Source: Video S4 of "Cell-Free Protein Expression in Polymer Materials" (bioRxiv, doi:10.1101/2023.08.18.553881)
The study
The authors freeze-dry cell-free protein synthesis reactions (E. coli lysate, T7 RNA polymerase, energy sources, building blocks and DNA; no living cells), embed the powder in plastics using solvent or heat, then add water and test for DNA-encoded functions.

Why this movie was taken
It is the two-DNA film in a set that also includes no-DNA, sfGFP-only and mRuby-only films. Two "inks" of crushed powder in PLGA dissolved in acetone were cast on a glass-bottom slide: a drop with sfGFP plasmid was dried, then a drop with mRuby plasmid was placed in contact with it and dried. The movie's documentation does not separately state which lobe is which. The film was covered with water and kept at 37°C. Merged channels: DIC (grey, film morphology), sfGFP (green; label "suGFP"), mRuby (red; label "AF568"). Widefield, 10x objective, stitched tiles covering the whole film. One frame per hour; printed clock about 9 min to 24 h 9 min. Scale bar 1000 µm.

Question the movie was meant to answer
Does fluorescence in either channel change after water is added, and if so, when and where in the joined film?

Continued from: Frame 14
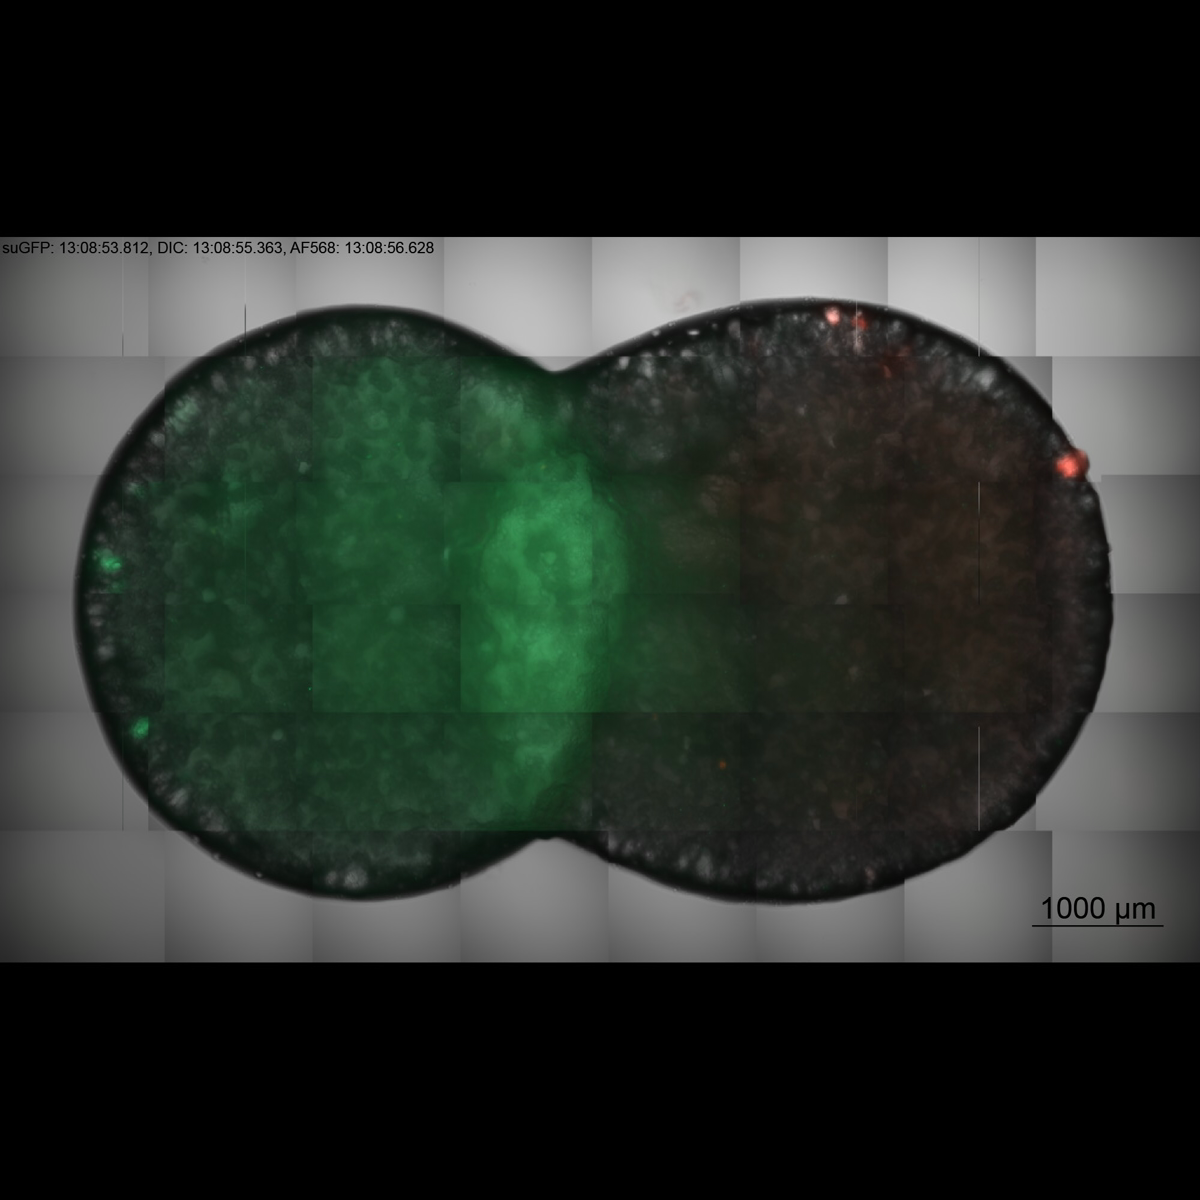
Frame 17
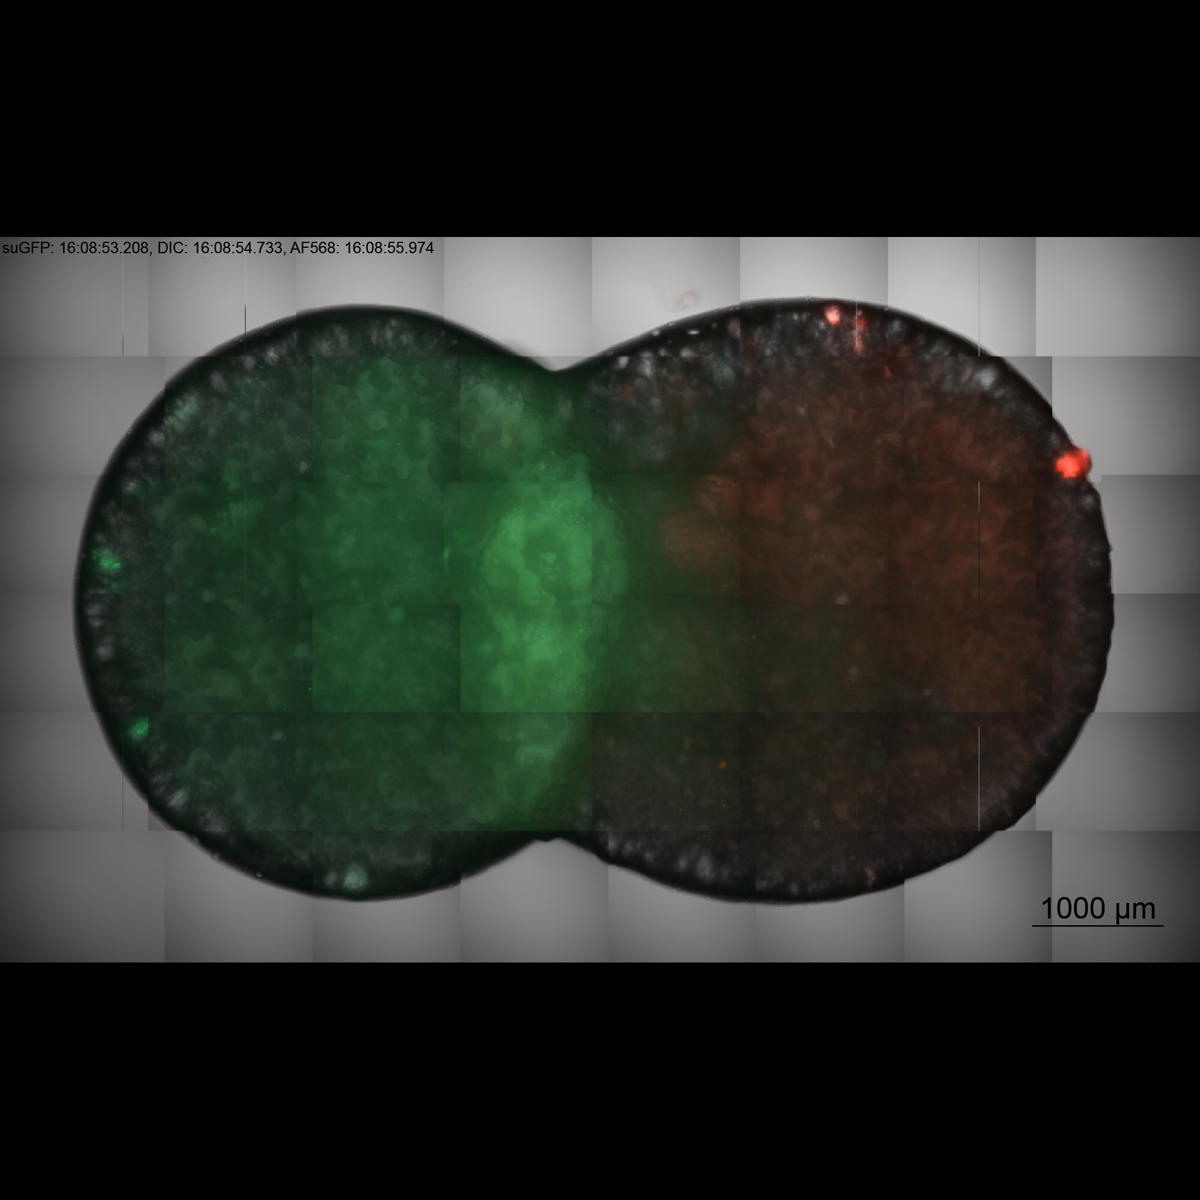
The right lobe is still gaining mature mRuby while the sfGFP reaction has stopped gaining. mRuby rises at each hourly step through its upper and outer interior, while the lower part lags. Both inks should carry similar lysate and energy supplies, so late chromophore maturation of mRuby made earlier probably contributes, though a slower reaction in this lobe would look alike. The signal follows a mottled texture that stays in place, suggesting product held in fixed polymer pores.

My earlier rim-to-interior oxygen account now looks too simple: a patch close to the seam also brightens, while much of the outer rim stays dim apart from its foci. Oxygen may enter through the film's face, rim product may leak out, or powder and pore structure may differ locally.

sfGFP peaks at about 14 h and by 16 h has slipped by some 5% in the waist, while its arc stays put. Meanwhile mRuby-channel signal in the waist roughly doubles in three hours, keeping pace with much of the right lobe. Steady or fading sfGFP cannot supply that rise, so mRuby is probably present in the overlap, made there or spread in, with blur from the lobe adding to it. The sfGFP program stays behind its arc; the mRuby program is less cleanly bounded.

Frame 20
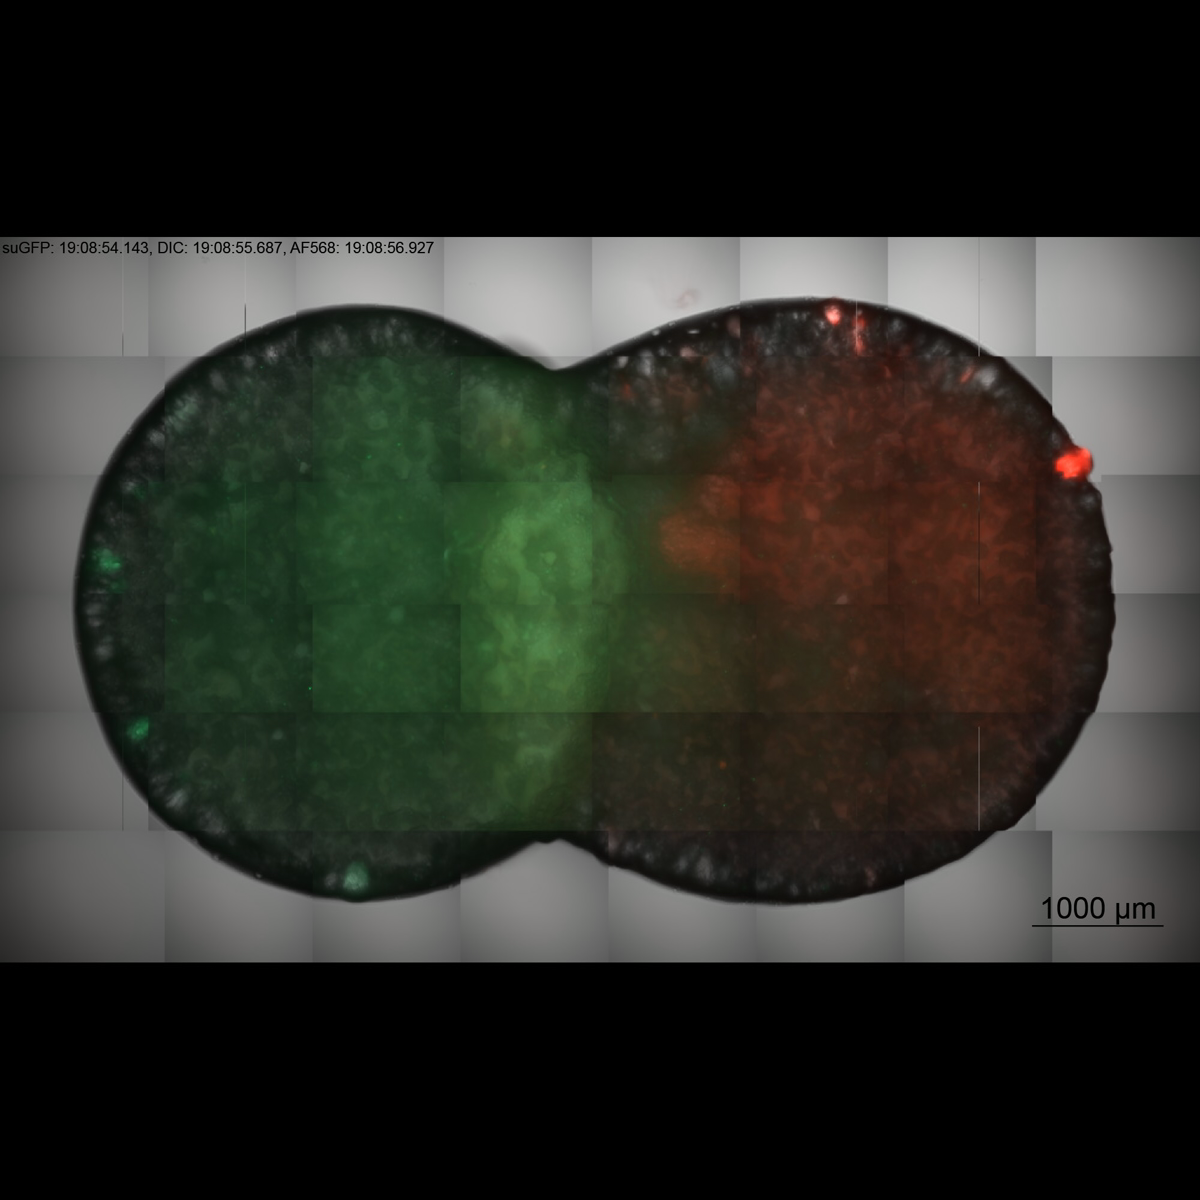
The right lobe is still accumulating mature mRuby, with no sign of levelling off by 19 h. mRuby climbs at a nearly constant hourly rate from 16 to 19 h, mainly in the upper and central interior and the patch near the seam, while small foci along the upper rim strengthen. Purified mRuby matures with a 2.8 h half-time [PMC2633614]. If synthesis had stopped when sfGFP levelled off, the gain should be tapering by now. This weakens my simple late-maturation account: either translation continues in this lobe, or scarce oxygen is holding maturation back.

The lower interior now gains too, though less; tile-edge steps exaggerate its boundary. The mottled texture stays fixed, consistent with product confined to pores.

sfGFP is now slowly fading, by roughly a tenth or more in the waist since its 14 h peak and less in the left lobe, while its arc stays put. The waist's mRuby-channel signal keeps growing in step with the right lobe, so mRuby is probably accumulating in the overlap. A weaker rise now extends into the seam side of the left lobe and falls off toward its outer margin. It exceeds the slow drift in the companion sfGFP-only and no-DNA films, so some mRuby may have spread or mixed there, though stray light from the bright lobe could contribute.

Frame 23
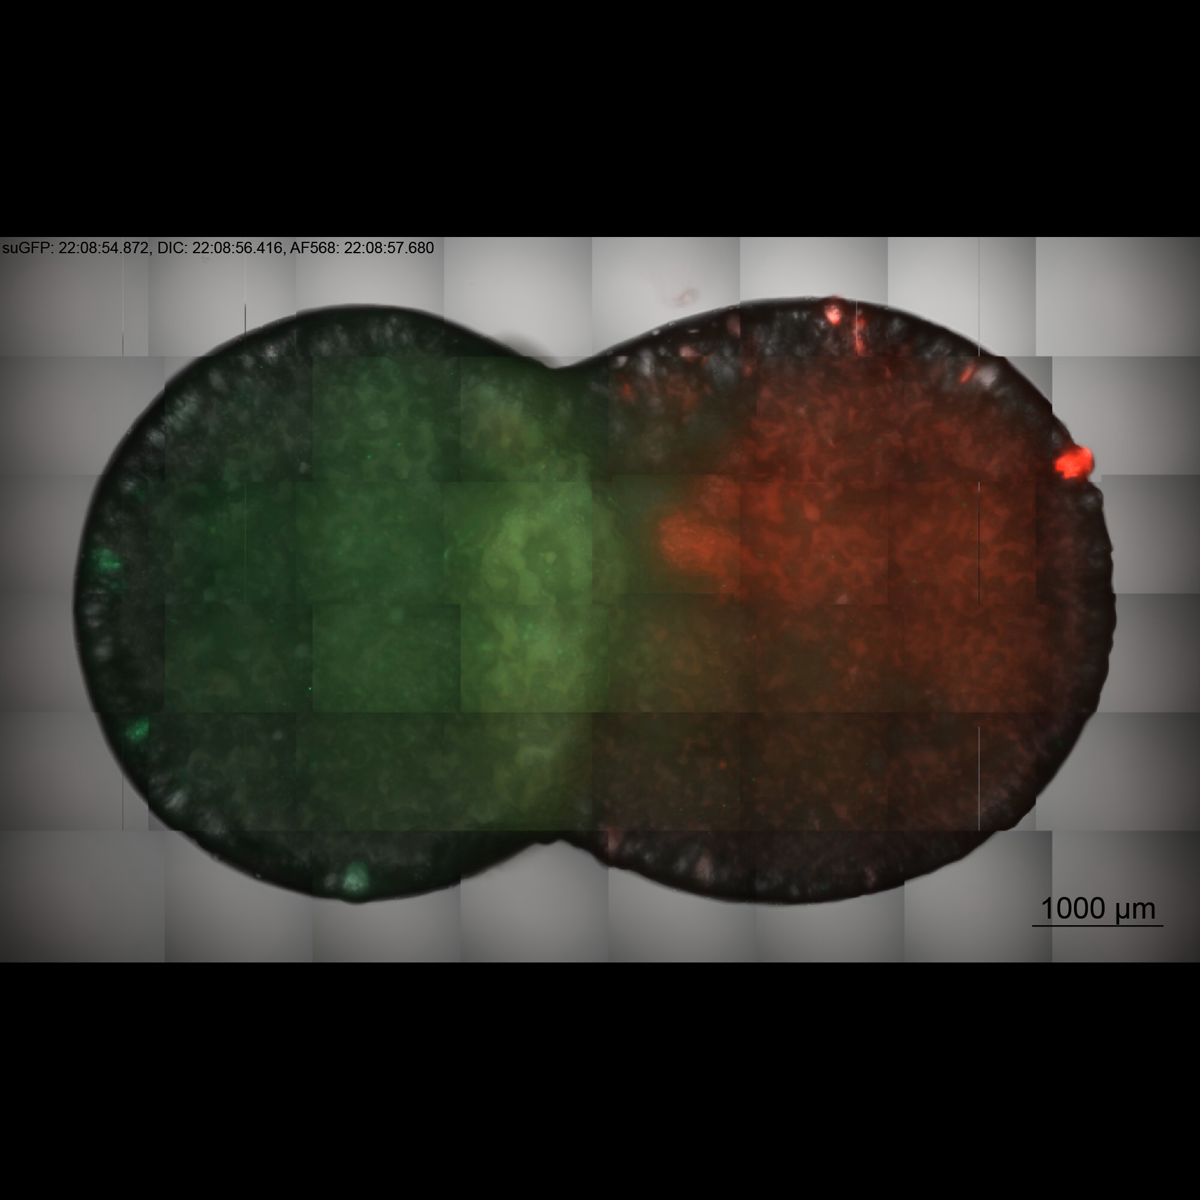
The right lobe is still adding mature mRuby at 22 h, many hours after sfGFP stopped gaining. The upper interior's hourly gain has started to shrink since 20 h, while the patch near the seam keeps nearly its full rate; the lower interior gains less. The largest rim focus has reached the top of the display range, so its steadiness says nothing about its chemistry. Older upper-rim foci look level below that limit, whereas a younger one still brightens, so rim pores are not all finished. The interior could still be translating, or its stored immature mRuby may be receiving oxygen slowly; this movie cannot separate these. In the companion mRuby-only film the rise is complete by about 20 h, so the longer rise here is not a fixed property of the protein.

sfGFP continues its slow fade in the waist while its arc stays put. The companion sfGFP-only film also fades late, but the no-DNA film does not, so sfGFP itself is probably being lost or dimmed. Slow leakage, bleaching or acid from fermenting lysate and hydrolysing PLGA could each contribute, since sfGFP loses fluorescence at low pH.

mRuby-channel signal strengthens in the waist and just beyond the arc, consistent with mRuby in the overlap. sfGFP remains behind its arc, but the mRuby side is not sharply bounded.

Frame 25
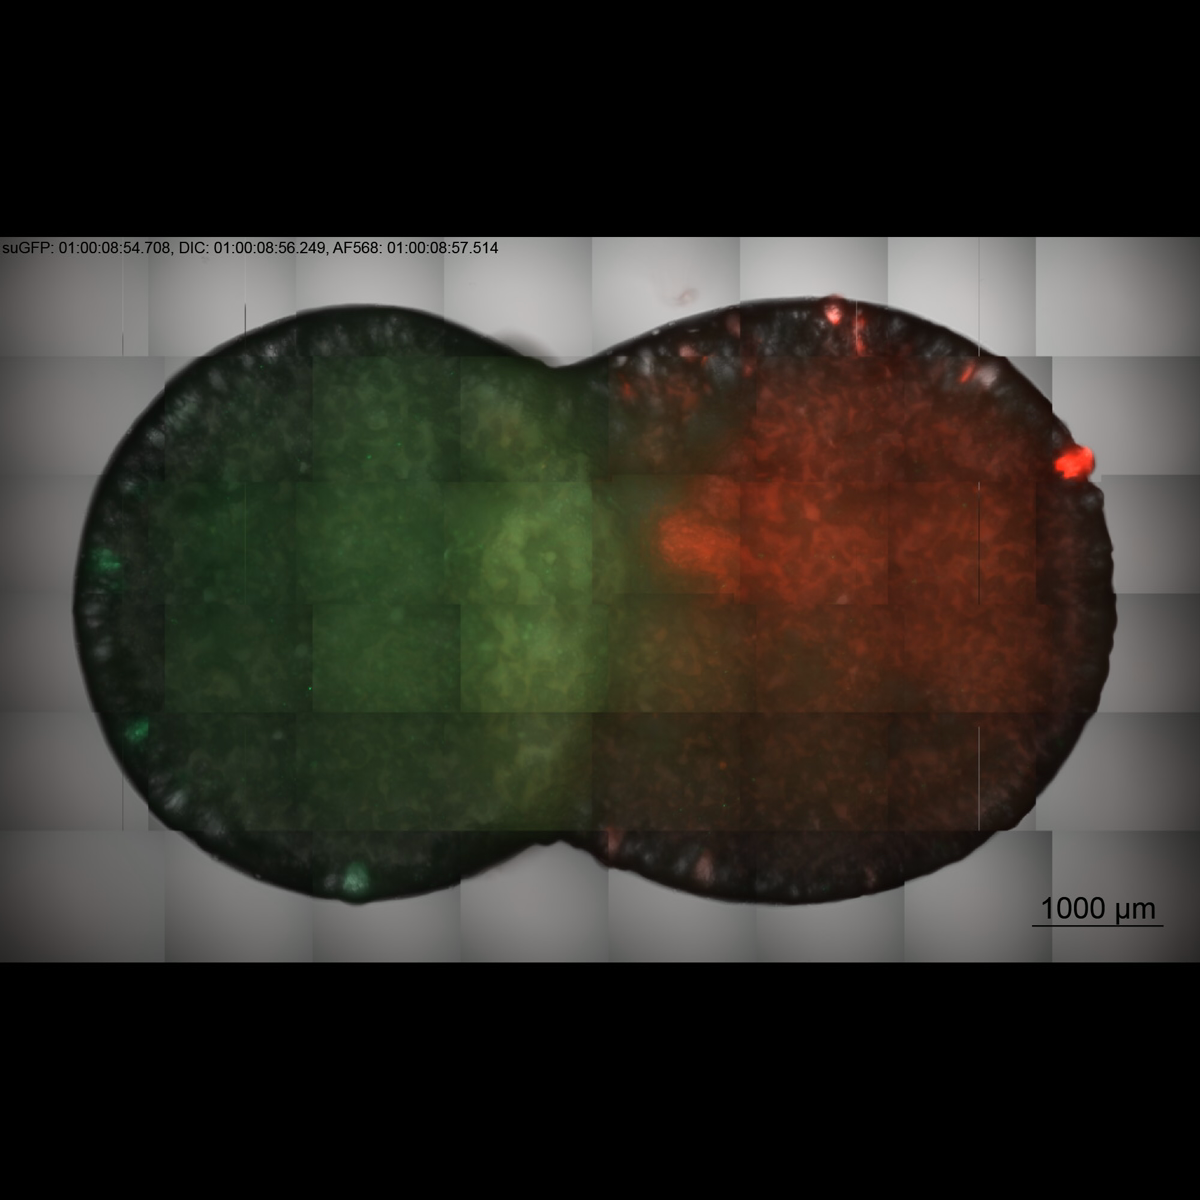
The mRuby reaction is slowing but has not levelled off as the film reaches 24 h. The right lobe still gains each hour at about half its 16 to 18 h rate, and the patch beside the seam at close to its full rate; the largest rim focus is at the display limit and cannot be judged. The slowing would fit either exhausted synthesis or a shrinking pool of immature mRuby, so it does not settle which drove the late rise.

sfGFP keeps its arc and dims slightly further. Since its 14 h peak it has lost about a quarter of its signal in the waist and about an eighth in the left lobe. The waist's mRuby-channel signal has reached about three quarters of the right lobe's average, too much of a rise for fading sfGFP alone to produce.

Overall, water switched on both DNA programs where they were probably cast: sfGFP from about 2 h, mRuby in rim foci from 7 to 8 h. The fixed sfGFP boundary and mottled pore texture suggest that the PLGA holds DNA or product locally. The separation is good for sfGFP but partial for mRuby, whose channel also rises in the waist and, more weakly, in the adjoining left lobe, through overlap, spread or blur.

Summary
Water restarts a dried, cell-free reaction: T7 RNA polymerase transcribes the plasmids, lysate ribosomes translate the mRNA, and each reporter must fold and mature its chromophore using oxygen. At 9 minutes, the wet film holds trapped bubbles and a weak sfGFP-channel haze that fades by 1 h; the no-DNA film shows the same, so it is background. By then the PLGA has darkened as water enters, and most bubbles are gone by 4 h. The left lobe makes sfGFP from about 2 h, first in rim foci and then throughout. sfGFP is strongest in the waist, slows after 10 h, peaks near 14 h, then fades by about a quarter in the waist and an eighth in the left lobe. The right lobe shows mRuby from 7–8 h, again first at the rim. mRuby spreads through the interior by 13 h, rises fastest around 16–19 h, and is slowing but still rising at 24 h. Continued synthesis and delayed maturation both remain possible. A fixed sfGFP arc and stable mottled texture suggest that PLGA pores hold DNA or product locally.

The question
Yes, fluorescence changes in both channels, and the movie answers when and where clearly for the two lobes. sfGFP rises in the left lobe and waist from about 2 h (4 h frame) and peaks near 14 h. mRuby rises in right-lobe rim foci from 7–8 h, is regional at 13 h, and is strong at 19 and 24 h. The plasmid positions are inferred from these signals. The answer is only partial at the seam: mRuby-channel signal in the waist grows from 13 h to about three quarters of the right lobe's average, and a weaker rise reaches the left lobe. Blur, diffusion and co-expression cannot be separated. The companion films support DNA dependence: sfGFP-only switches on at about 2 h and mRuby-only at about 9 h. The no-DNA film brightens modestly in the sfGFP channel at 8–12 h, so small late gains there are not all sfGFP.

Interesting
1. sfGFP is brightest in the waist. The background haze at 9 minutes was stronger there by a similar factor, about 1.4 over the neighbouring lobe, so thickness probably explains it; extra lysate from the second drop is not needed. Confidence is moderate. Measuring thickness confocally, and casting a DNA-free second drop with or without lysate, would test this.

2. mRuby keeps rising about ten hours after sfGFP stops gaining. mRuby's 2.8 h half-maturation in solution [PMC2633614] is too short for this unless oxygen is scarce or translation continues, and the mRuby-only film finishes by about 20 h. I am confident of the timing, but not of the cause. Adding a translation inhibitor at 13 h, varying oxygen and swapping casting order would separate these.

3. Rim pores seem to run on separate clocks. The left lobe's early upper rim focus nearly disappears by 24 h, while a lower rim focus, not evidently fluorescent at 13 h, shows sfGFP by 19 h. Pores may wet, react and leak independently; confidence is moderate, since focus shifts could contribute. Confocal imaging with a water-soluble tracer dye, plus assaying the surrounding water for sfGFP, would test this.

